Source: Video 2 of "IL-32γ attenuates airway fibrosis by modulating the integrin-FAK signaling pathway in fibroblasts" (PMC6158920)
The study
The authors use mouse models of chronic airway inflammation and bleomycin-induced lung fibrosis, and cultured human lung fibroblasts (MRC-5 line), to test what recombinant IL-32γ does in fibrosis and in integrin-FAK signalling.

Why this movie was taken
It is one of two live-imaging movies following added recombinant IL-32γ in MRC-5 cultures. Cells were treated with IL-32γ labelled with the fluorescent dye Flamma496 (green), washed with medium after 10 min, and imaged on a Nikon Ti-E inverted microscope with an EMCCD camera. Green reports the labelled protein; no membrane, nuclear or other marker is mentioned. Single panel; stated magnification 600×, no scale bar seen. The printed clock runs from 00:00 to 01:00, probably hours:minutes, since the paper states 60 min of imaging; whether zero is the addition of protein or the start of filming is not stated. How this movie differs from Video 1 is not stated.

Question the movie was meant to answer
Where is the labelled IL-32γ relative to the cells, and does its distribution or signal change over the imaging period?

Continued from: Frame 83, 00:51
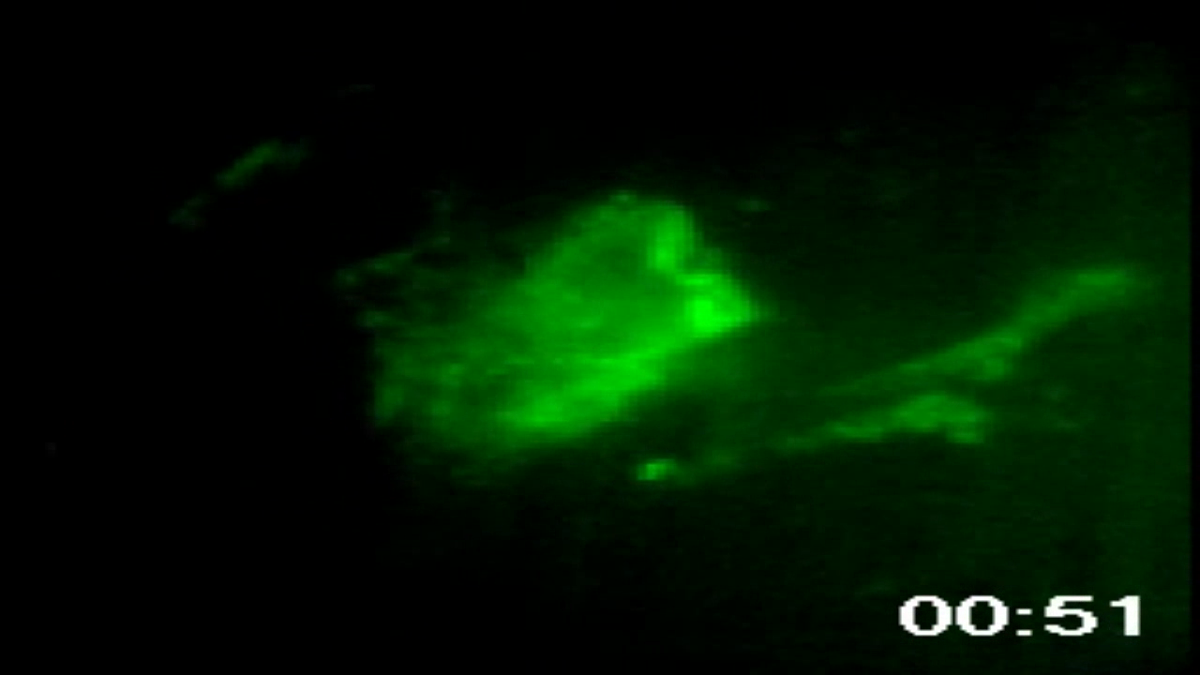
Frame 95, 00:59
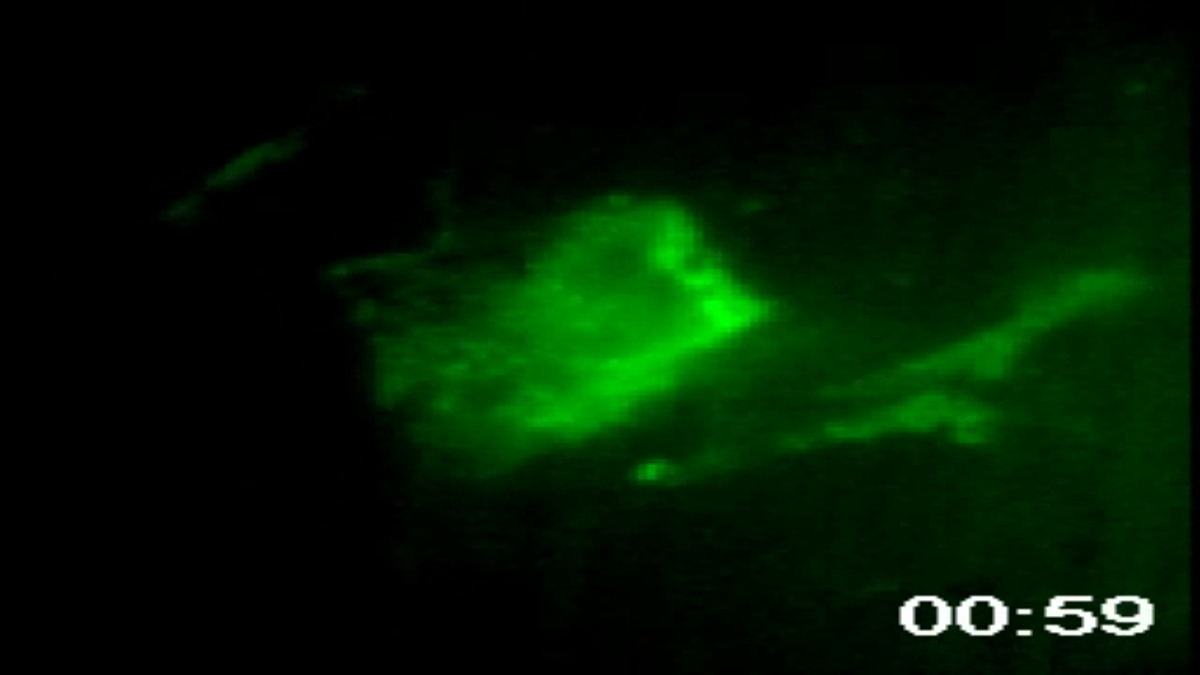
The main fibroblast is rebuilding its edge around the gripping corner, and its IL-32γ follows. The corner gradually sharpens and pushes slightly outward, while the notch above it fills with short, beaded signal, giving that side a straighter edge. The corner's link to the flank ridge strengthens again as the ridge's far end softens, so the relaxation I described last time was partial and local. Tension is probably being redirected toward a firmer adhesion as lamella fills the notch, although folding or local thickness could also brighten it.

On the thin side, the upper corner draws out into a fine strand, perhaps a small protrusion or retraction fibre. The oval is shallower than early in the movie and does not deepen here, and no spots can be traced inward. The neighbouring processes and patch barely move, and the weak line beyond becomes thinner.

Over nearly an hour, these cells visibly retain IL-32γ while reshaping. Whether it is on the surface or inside, and whether it drives the reshaping, remains unresolved.

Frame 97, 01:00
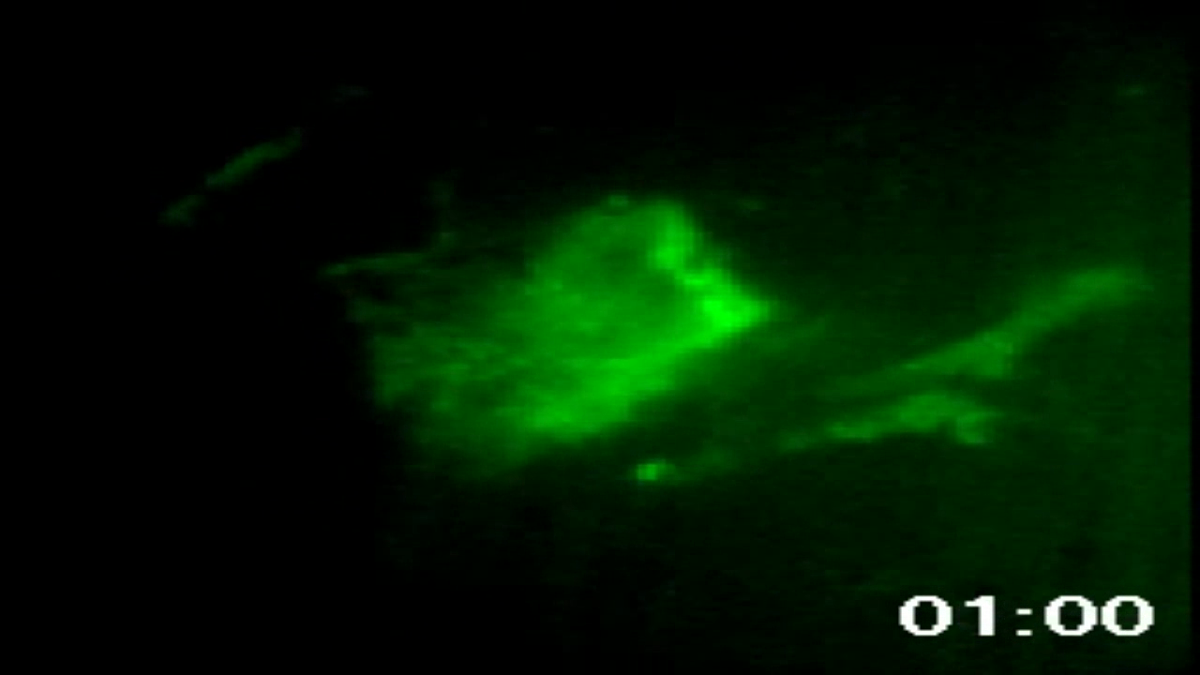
The fibroblasts keep their IL-32γ in place over this last minute, with no movement large enough to count as remodelling. The main cell's flank ridge, gripping corner, beaded notch and fine upper strand all persist, the oval keeps its low contrast, and the neighbouring processes and patch stay still. A faint streak just beyond the gripping corner is a little clearer in the final frame, perhaps a thin protrusion or retraction fibre, but one frame cannot establish growth.

Over the hour, labelled IL-32γ remains with cells that keep adjusting their edges and adhesions, without visible bulk transfer into inward-moving endosomes. The early marginal pattern is not kept everywhere, however: the line of signal opposite the ridge has gone, and the thin side is dimmer. This is compatible with lasting surface binding, including to integrins, but also with protein internalised before filming or carried in unresolved vesicles. Receptor identity, FAK activity and any effect on the reshaping remain untested here.

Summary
MRC-5 fibroblasts grip their substrate through integrin adhesions, pull with actomyosin, and keep the added IL-32γ as they reshape. At 00:00 the protein is with the cells, strongest along the main cell's lateral margins and flank ridge and dimmer over an oval, possibly the nuclear region. Through 00:07 the cell pattern holds while signal rises about equally over cells and cell-free space, more likely background than new binding; the haze falls again after about 00:30. Only the separate bright patch moves from the start, creeping toward the lower process.

From about 00:14 the cells remodel. The margin opposite the flank ridge loses contrast, is faint by 00:22 to 00:30 and indistinct by 00:36, and the main cell's thin corners retract, the lower one rounding by 00:43. Between about 00:20 and 00:24 a blurred labelled body crosses the field to the gripping corner and leaves a faint veil there. At 00:25 the lower process's outermost bead snaps inward in under 40 seconds, probably by adhesion failure and recoil. From 00:51 to 00:59 the notch above the gripping corner fills with beaded signal and the corner sharpens. Without an untreated control, none of this reshaping can be credited to IL-32γ.

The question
Partly answered. IL-32γ is cell-associated throughout. Its distribution changes slowly: marginal enrichment opposite the ridge is lost between 00:07 and 00:36, and by 01:00 the strongest signal lies at the gripping corner and beaded edge. Much of this follows cell shape, so protein moving independently of the membrane is not shown. The thin side ends at about half its 00:14 brightness, a larger fall than the haze, but retraction, thinning and bleaching are not separated from protein loss. The labelled cell in Video 1 also dims over its recording, and its haze is likewise brightest toward the same side of the field, which points to optics or bleaching for part of these changes. Black cutoff and saturation of the ridge also prevent a firm reading of total signal. No inward-moving puncta are resolved; Video 1 shows small bright spots inside the cell outline, so spots can be seen in such recordings, but surface-bound and internalised protein cannot be separated. Receptor identity and FAK activity are not tested.

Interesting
1. The gripping corner acquires beaded IL-32γ signal as its edge straightens (compare 00:43 with 01:00). The beads could be protein at integrin clusters, membrane ruffles or vesicles. Confidence: high in the pattern, low in the cause. Test: TIRF with tagged paxillin and a membrane dye, then acid wash to strip surface protein.

2. A blurred labelled body travels about one main-cell length in three minutes and merges with the flank signal at 00:24, so some signal there may come from outside the cell. The lower process recoils a minute later, but the patch had slowed since about 00:17 and shows no step at the recoil, so neither event is shown to be linked to it. Confidence: high in the body's path, low in contact and in any cause. Test: z-stacks with faster imaging, a membrane dye, and laser-cutting a process.

3. Cells differ greatly in label: one is bright, its neighbours weaker. Receptor abundance, thickness or membrane damage could explain this; the bright cell's continued reshaping makes death unlikely. IL-32 isoforms α and β and an IL-32θ mutant are reported to bind αVβ3 and αVβ6 (PMC10203490), which makes these integrins candidates. Confidence: moderate. Test: co-stain both integrins, add a viability dye and volume marker, and compare with labelled inert protein.

